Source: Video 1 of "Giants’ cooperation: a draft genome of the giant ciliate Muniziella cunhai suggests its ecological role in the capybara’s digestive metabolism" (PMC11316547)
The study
The authors collected M. cunhai, a very large single-celled ciliate (around 3 mm), from the cecal contents of one capybara (Hydrochoerus hydrochaeris) killed by a car in Brazil. They checked its morphology, sequenced its macronuclear genome, placed it in a phylogeny and annotated its genes.

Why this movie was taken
The paper gives no caption and does not cite the video by this name. It most likely belongs with the morphological description of the species, which cites a supplementary 'File S2'; this match is unsure. The frames show several large rounded bodies, presumably M. cunhai, with dark debris, in a single transmitted-light view. No stain, fluorescent marker or genetic change is mentioned for it. Preparation, magnification, scale, frame interval and real duration are not given, and no clock or scale bar is visible in the frames supplied.

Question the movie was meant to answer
Not stated; probably, what do these ciliates look like under the microscope, and what, if anything, changes in their shape, position or contents over time?

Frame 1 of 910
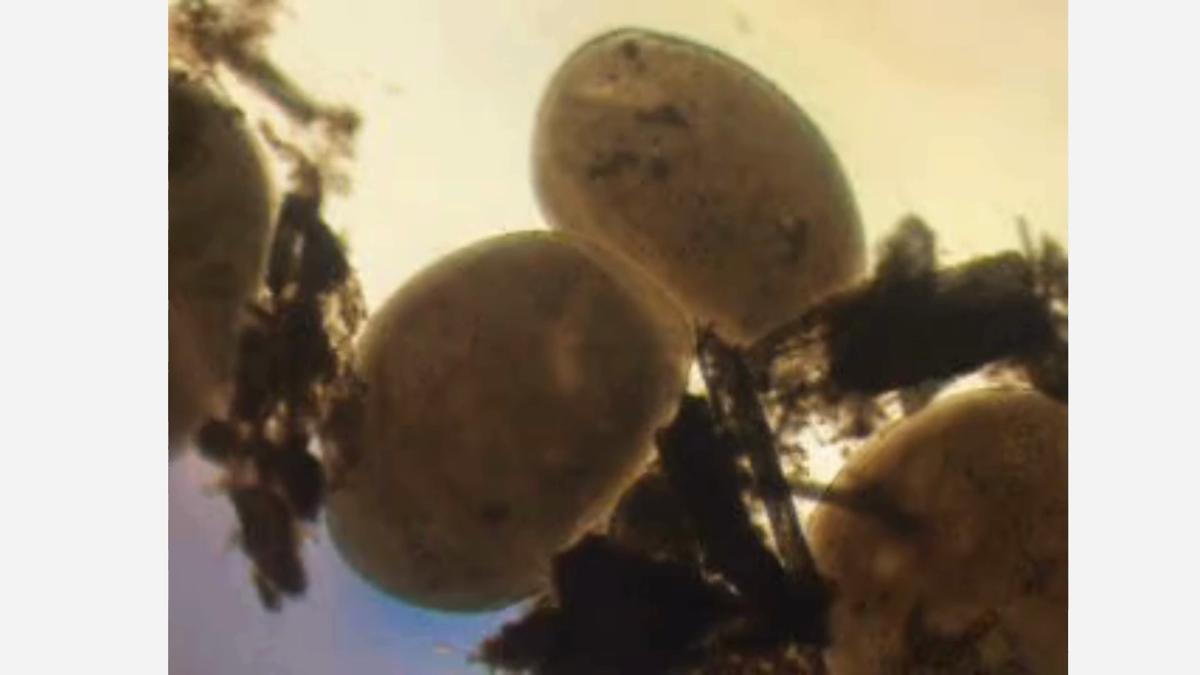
Each large ovoid body is presumably a single *Muniziella cunhai* cell, a giant ciliate living among the fermenting plant matter of the capybara cecum. In related trichostome gut ciliates, rows of beating cilia cover the cortex, move the cell and help carry food toward a vestibulum leading to the mouth. Food is then enclosed in vacuoles and digested, typically under low oxygen, while a large macronucleus supplies most gene expression and contractile vacuoles expel water. The unstained movie can test whether these cells swim, rotate, deform or shift their contents outside the host.

At the start, two whole cells and parts of two others lie among dark fragments, probably plant fibre from the cecum. The cells look intact: their outlines are smooth and continuous, with no visible leak of cytoplasm, so the cortex is still holding its shape. Their thick, granular cytoplasm absorbs and scatters much of the transmitted light, and the dark patches within the upper cell could be ingested plant particles, though debris above or below it could look the same. A paler streak in each whole cell might be a nucleus, vacuole or part of the vestibular region. The two touching cells could be simply crowded together; nothing here establishes division or conjugation. Cilia are not resolved, and one frame cannot show whether the cells are active.

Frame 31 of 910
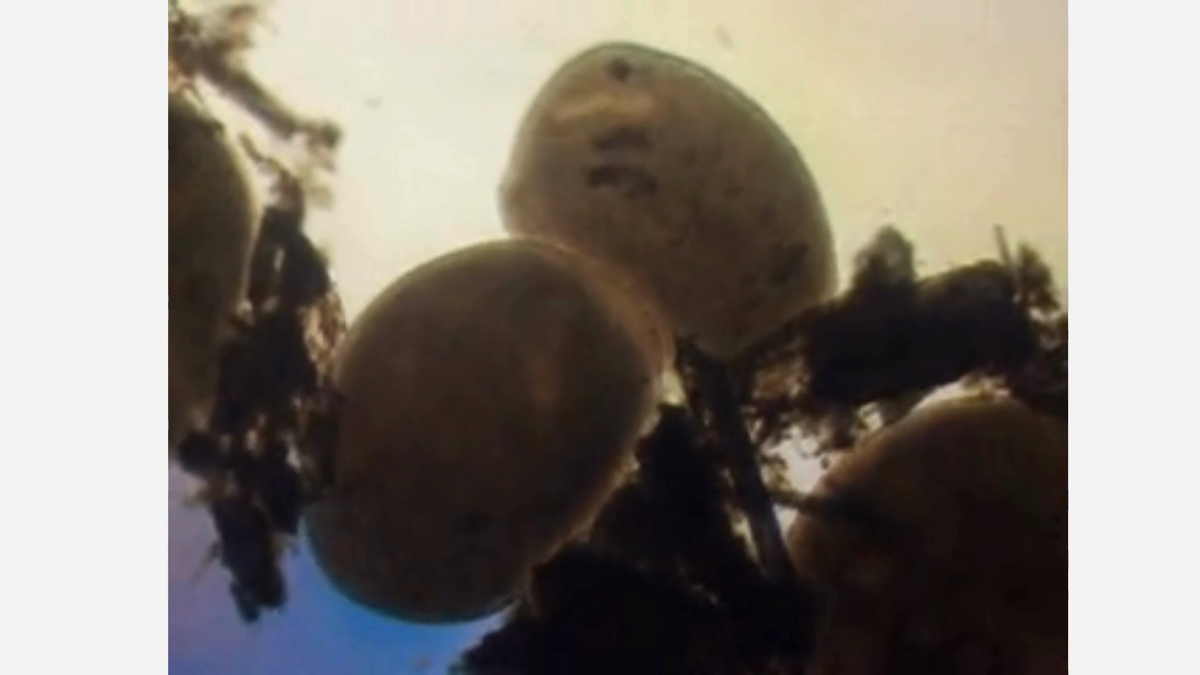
The upper cell is probably alive and slowly rolling in place, while its neighbours stay put. Its dark patches gradually regroup from a scattered cluster into two short, stacked bars near the free end, and its margin just above the lower cell, smooth at first, begins to bulge into a small knob. The cells and debris also drift together, which is best explained by movement of the camera or sample, but that shared shift cannot rearrange marks within a single cell. An asymmetric ovoid turning about its long axis would show both a new profile and a new view of its contents. Beating cortical cilia could supply the torque, with the adjacent cell and plant debris blocking forward travel. Streaming cytoplasm or a local cortical contraction could also contribute, and neither cilia nor flow is resolved.

The lower cell keeps its outline and pale streak nearly in place relative to the surrounding debris, so activity there is not evident. The general darkening is a lighting change, not denser cytoplasm, and all visible cell margins remain intact.

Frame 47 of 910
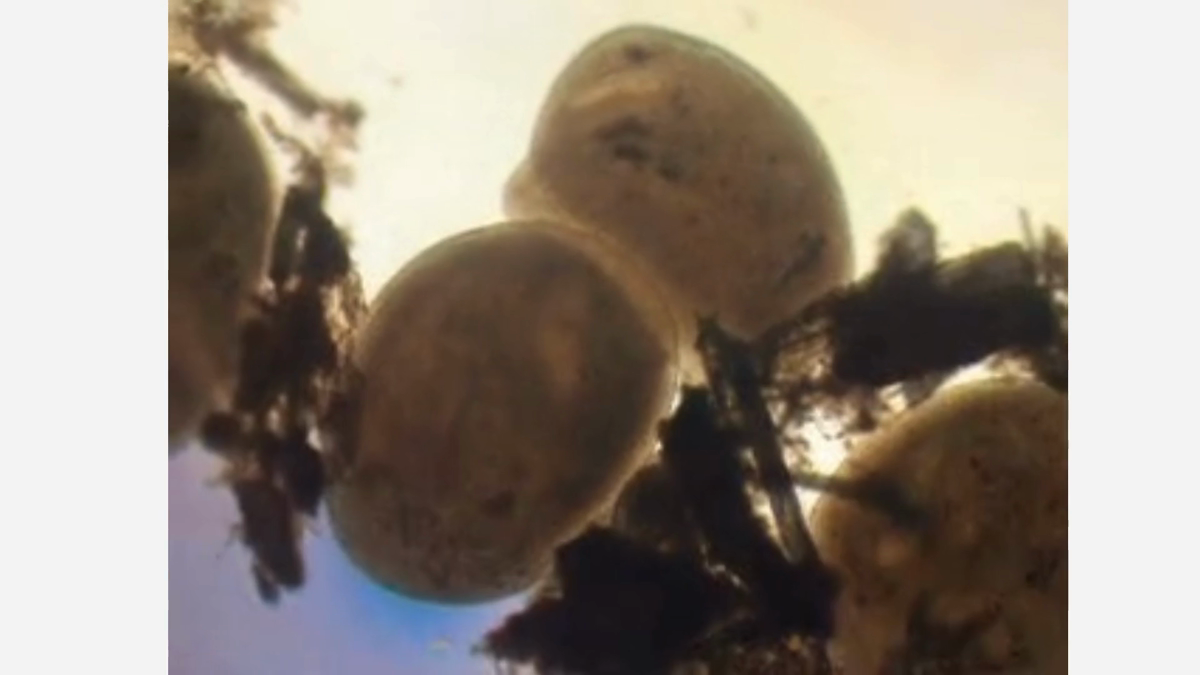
The upper cell keeps rolling, and its two faces now give the roll away. Its two stacked dark bars tilt and merge into an oblique cluster that shifts slightly toward the lower cell, while fine granules elsewhere in the body drift the opposite way. Marks on the near and far faces of a turning, translucent cell should cross like this, whereas a local contraction would not move them in opposite directions together; cytoplasm circulating inside a still cortex could, and remains the alternative. The dark spot near the free end hardly moves, as expected of a mark at the edge of its swing, where rotation carries it mostly along the line of sight.

Beside the lower cell, the bulge in the margin grows into a clear knob. A cortical fold or a lip near the mouth coming into profile would do this, but no opening or cilia can be identified.

The lower cell keeps its outline, and its dark inclusion moves only with the shared drift. Brighter light and probably a focus change reveal pale rounded bodies and dark granules in the partly visible cell beside the debris, perhaps vacuoles and food, rather than newly formed contents.

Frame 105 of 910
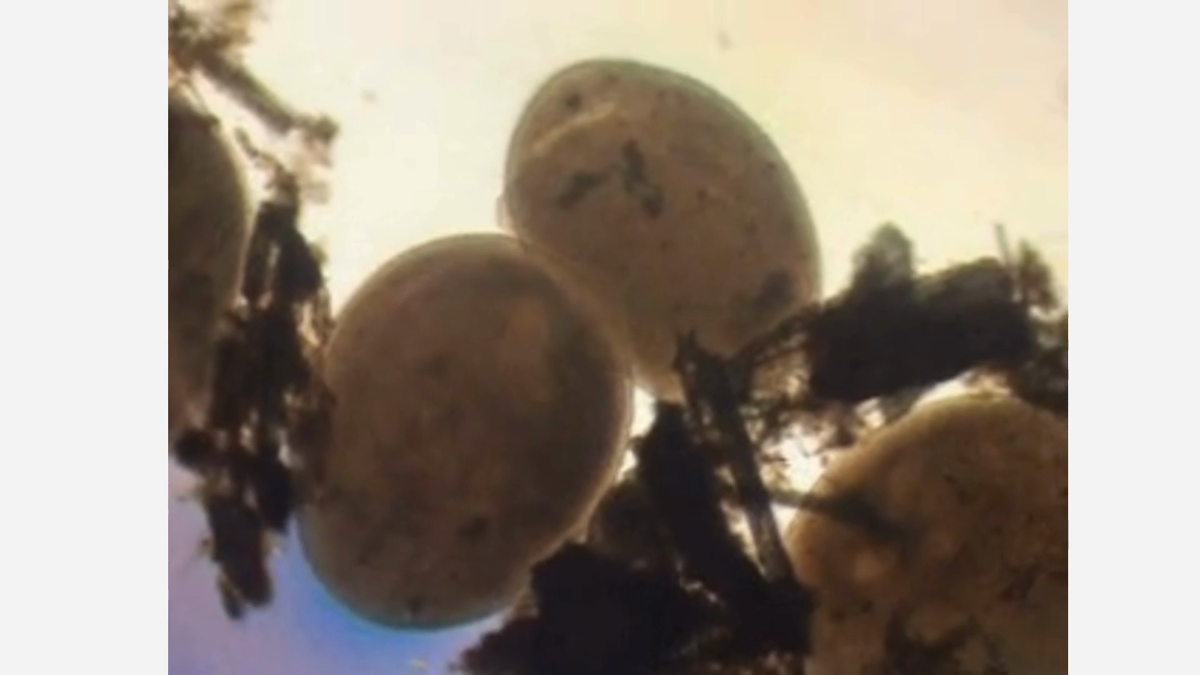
The upper cell goes on turning as a whole. Its dark spot and pale streak now shift together toward the knobbed margin, and the knob itself, still growing at first and tallest about a fifth of the way through the interval, sinks to a faint bump by the end. A cortical fold or oral lip rotating through profile and out again would do this; local protrusion and retraction is the alternative. The central cluster also spreads into separate arms and a rounded piece, which could be ingested particles at different depths seen from a new angle, or particles partly carried by cytoplasmic flow.

The lower cell is no longer passive. Its side facing the plant fibres draws away gradually, opening a bright gap, and its outline becomes slightly narrower and longer. The upper cell settles a little toward the same debris. Beating cilia could make the lower cell pivot, or its cortex could contract, though pressure from its neighbour or fluid movement could also displace it. The two cells still overlap or touch, and their margins remain intact.

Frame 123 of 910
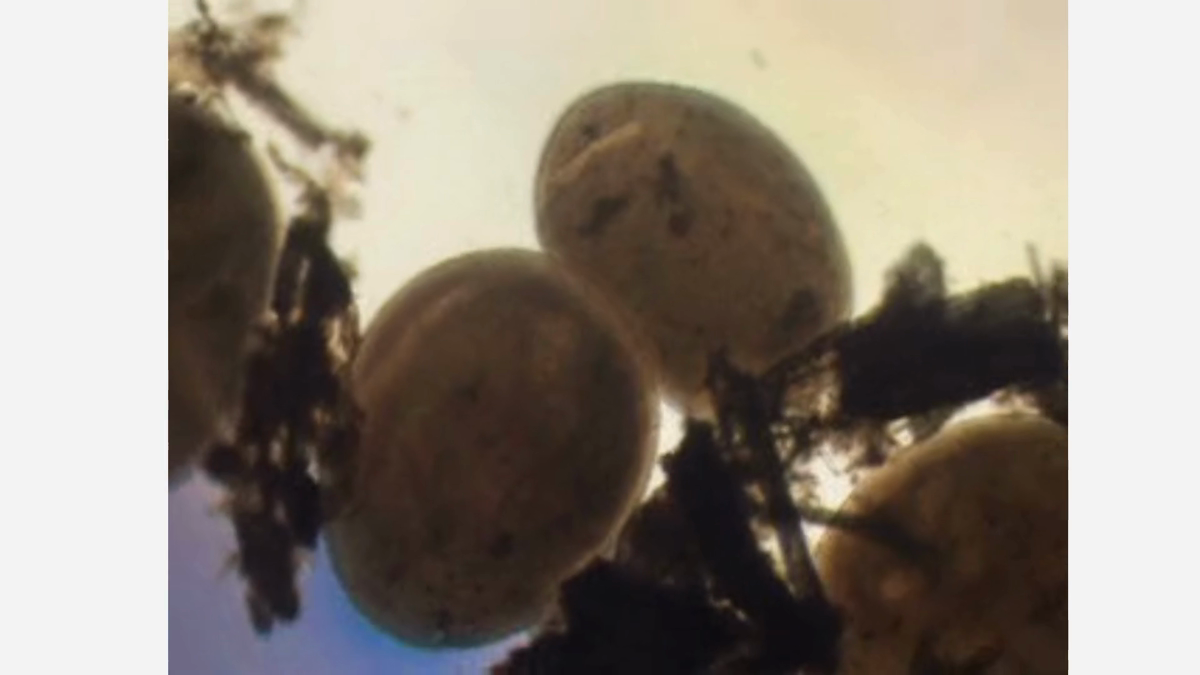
The upper cell probably continues its slow roll, now with less sign of internal streaming. Relative to its own outline, the dark spot near the free end, the pale streak, the nearer dark arm and the patch at the opposite side all shift slightly toward the side that bore the knob, though the farther arm barely moves. The last faint bump there disappears and leaves a smooth margin. Landmarks moving largely together as a surface feature leaves the profile fit rotation better than independent carriage by cytoplasm, and they make local retraction of the knob less necessary. The cell outline hardly changes, so no strong contraction is evident.

The lower cell moves only marginally farther from the plant fibres, with its dark inclusions moving along with it, which suggests a small displacement or pivot of the whole cell. Fine dark granules stand out more in both cells late on, probably because of focus and image sharpness rather than new uptake. The cells remain in contact or overlapping, and cilia are still unresolved, so ciliary drive remains a guess.

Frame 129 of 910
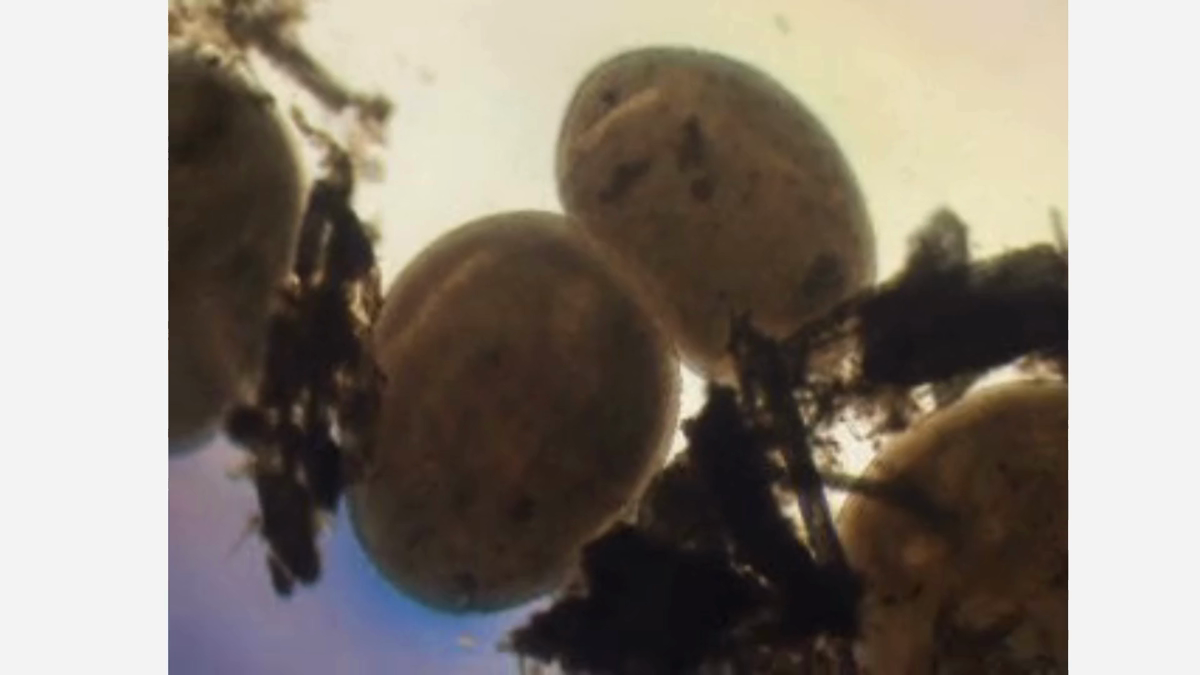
The upper cell's roll barely registers over these six frames. Both cells, the two partial neighbours and the plant fibres shift together by nearly the same amount, so most of the visible movement belongs to the stage or sample. Once that shared shift is set aside, the dark spot still creeps toward the lower cell by about 2% of the cell's width, at the same slow pace as in the frames before. The pale streak, both arms of the central cluster and the patch beside the fibres otherwise keep their spacing to within the blur.

The step is too small to prove anything alone, but it fits a roll that has not paused. The near-stillness argues against fast cytoplasmic streaming or a rapid cortical contraction at this moment. The lower cell's inclusions stay fixed relative to its margin, and the contact between the two cells is unchanged. The margins stay smooth and unbroken, so the cortex still appears intact.

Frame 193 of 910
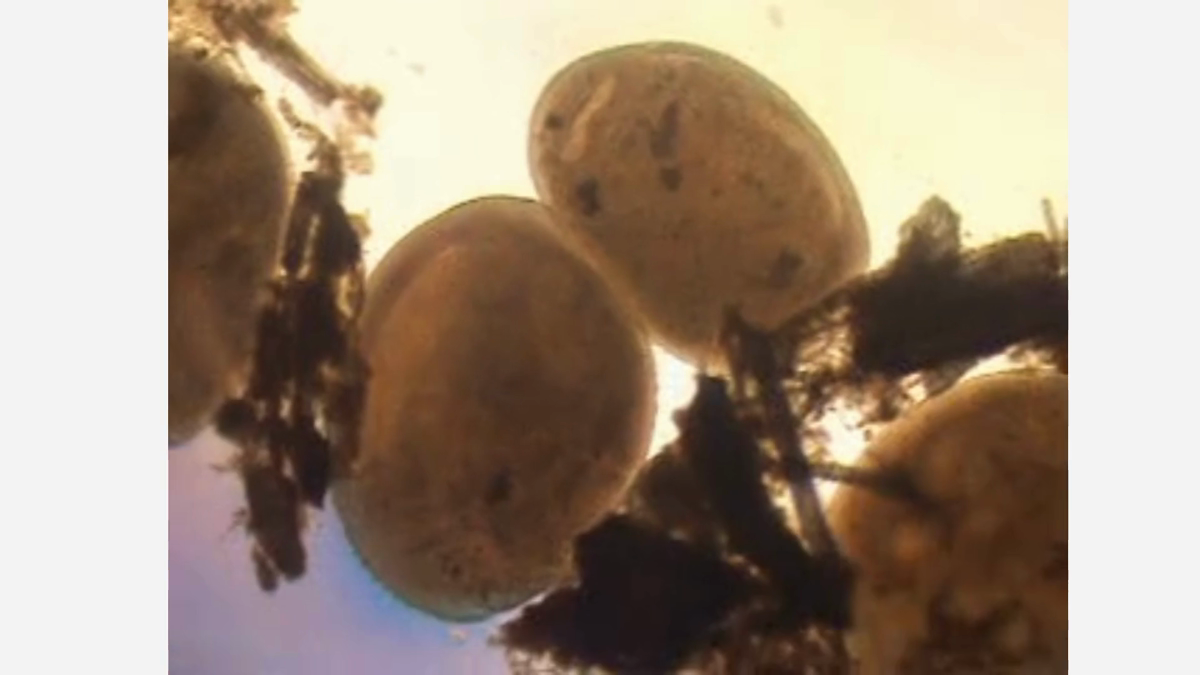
Both whole cells are now turning. In the upper cell, the dark spot, pale streak, nearer dark arm and far patch all shift toward the side facing the lower cell, by more than the shared drift. The streak also steepens, as it would if carried round a curved surface. Its free end extends slightly into a narrower taper, either an asymmetric cell turning in profile or a mild cortical elongation.

The lower cell draws further from the plant fibres, while its far pole reaches further past them. Along its flank away from the upper cell, a pale band with a second contour strengthens and widens, and its dark inclusion begins to slide toward that same flank. A ridge or groove carried round by a slow roll would explain the band, as the knob does in the upper cell. Its pale streak fades too, although focus and brighter light contribute.

A thin, paler rim now lines the upper cell's free side, possibly clear ectoplasm, a ciliary coat or another cortical ridge coming into view. Ciliary beating remains the likeliest motor, but no individual cilia are resolved. Both margins remain unbroken.

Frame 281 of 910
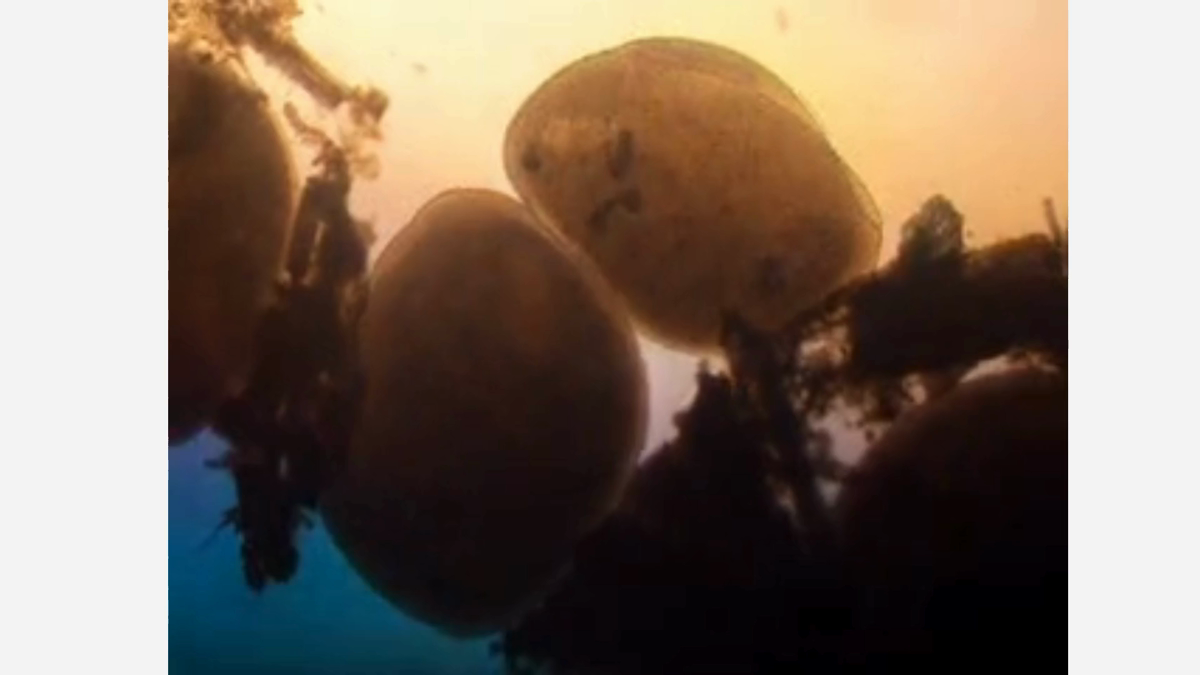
The upper cell keeps rolling, and its contents now move as they would in a translucent body seen from both faces. The dark spot, pale streak and central arms shift further toward the lower cell until the spot reaches that margin, while the dark patch that had neared it shifts back inward until it and an arm nearly meet. Fine granules likewise run both ways at once, which fits near and far faces of a turning cell.

On its free side, the pale rim widens into a crescent along most of the cell's length, bounded by a second contour, with a small notch near the top. The turn is probably bringing a long cortical ridge or groove into profile. In pycnotrichid ciliates a vestibular groove runs at least half the body length [PMC3610628], but no mouth is identifiable here.

The lower cell turns further too. Its dark inclusion slides steadily across, toward the flank away from the upper cell, by about a fifth of the cell's width, while the pale band on that flank gives way to a blunt, shouldered dome at the upper pole. A slow roll explains both better than cortical contraction. Dimming light hides its inclusions late on, so their fading is not digestion or expulsion.

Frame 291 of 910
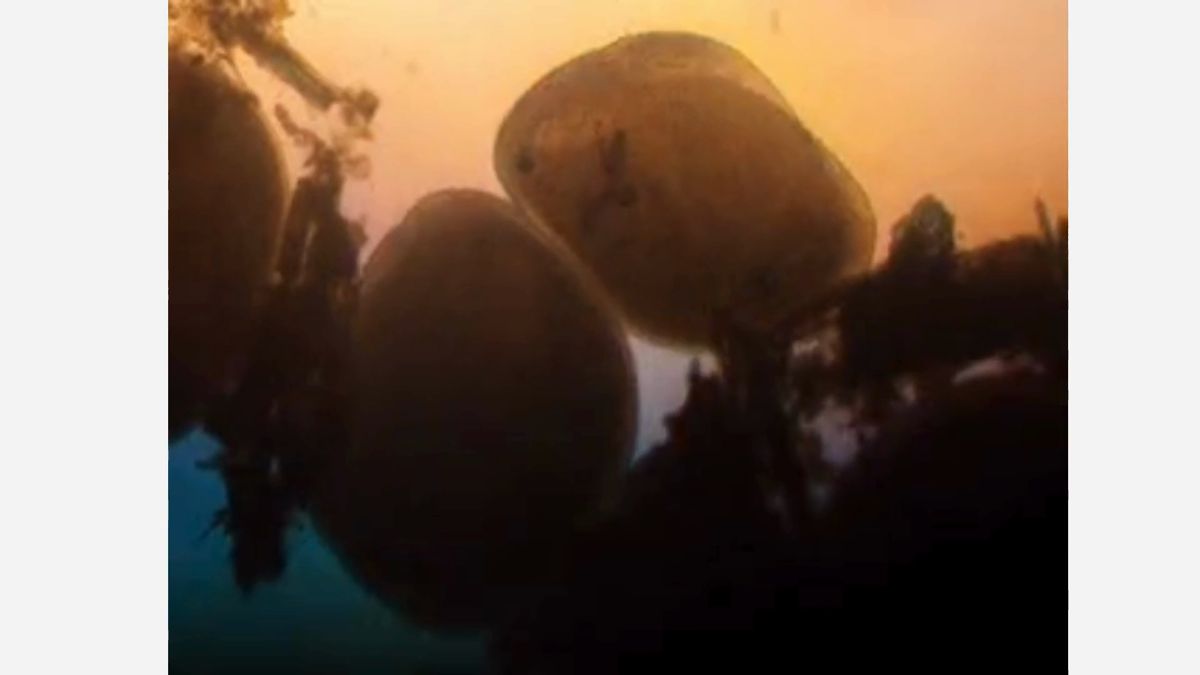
The upper cell is still turning, although only its margin shows it. Over these ten frames the pale crescent on the free side rises by about 3% of the cell's width and the notch beside it deepens. Meanwhile the dark spot, the pale streak and both central arms hold their places within the body. The spot is at the margin beside the lower cell, the edge of its swing, where a roll moves it mostly along the line of sight. A ridge being carried into profile fits this; a local outward bulge of the cortex is the alternative. Nothing suggests fast streaming or a sudden contraction.

The fading light shows something about the cell's layers. The interior darkens strongly, while the crescent stays pale and separates sharply from the body, so it is probably a thin or granule-poor part of the cortex beside a denser granular endoplasm holding food. The lower arm and the far patch fade with the light, so they are not being digested. The lower cell keeps its shouldered dome and its contact with the upper cell.

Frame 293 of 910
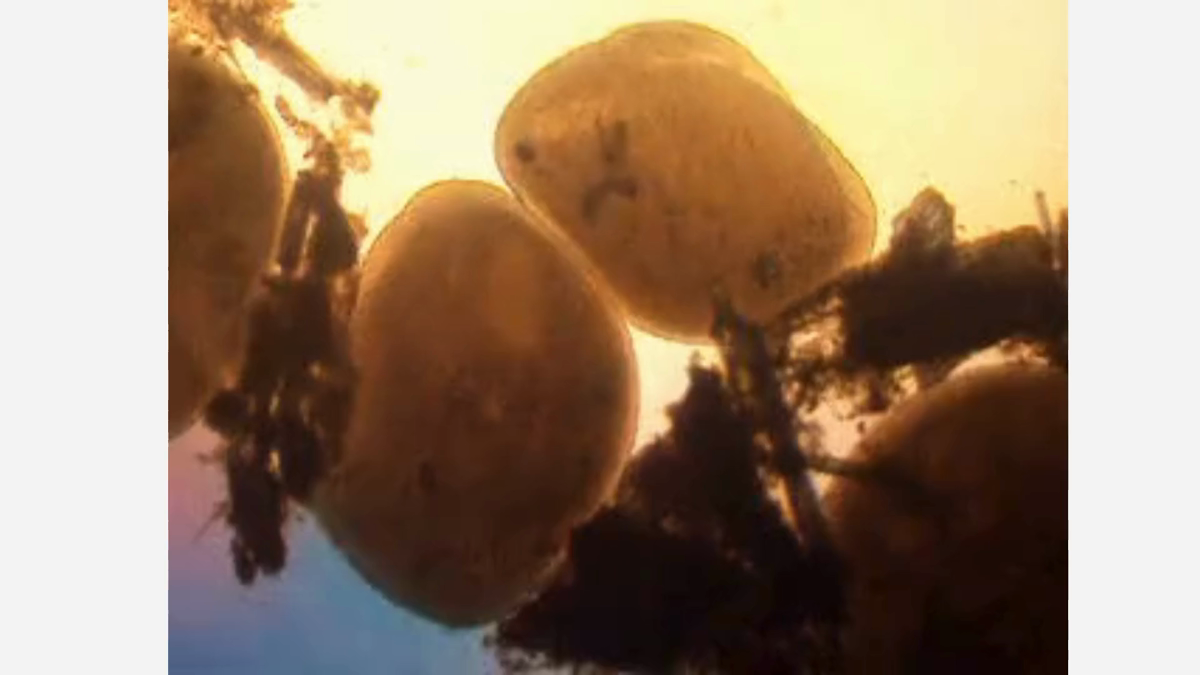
Neither whole cell changes much over these two frames. The light returns abruptly, and the cells and plant fibres shift together by a small, equal amount. In the upper cell, the dark spot, both central arms and the patch beside the fibres reappear in their earlier arrangement, with the lower arm now clearly a curved hook. That confirms that these inclusions, probably ingested plant particles, persisted through the dim spell.

The lower cell's pale streak and small dark inclusions also return, so the streak's earlier fading is weaker evidence of turning than I suggested, although the sideways movement of its dark inclusion still stands. The streak could be a nucleus or a less granular region of cytoplasm, seen only when enough light crosses the thick cell.

The upper cell's pale crescent is still there in full light and stands very slightly taller, so its rise during the dim spell was a real change of profile and not only stronger contrast. Clear ectoplasm alone would not rise this way, which favours a cortical ridge coming into profile. All visible margins, including that of the partial cell behind the fibres, remain smooth and unbroken.

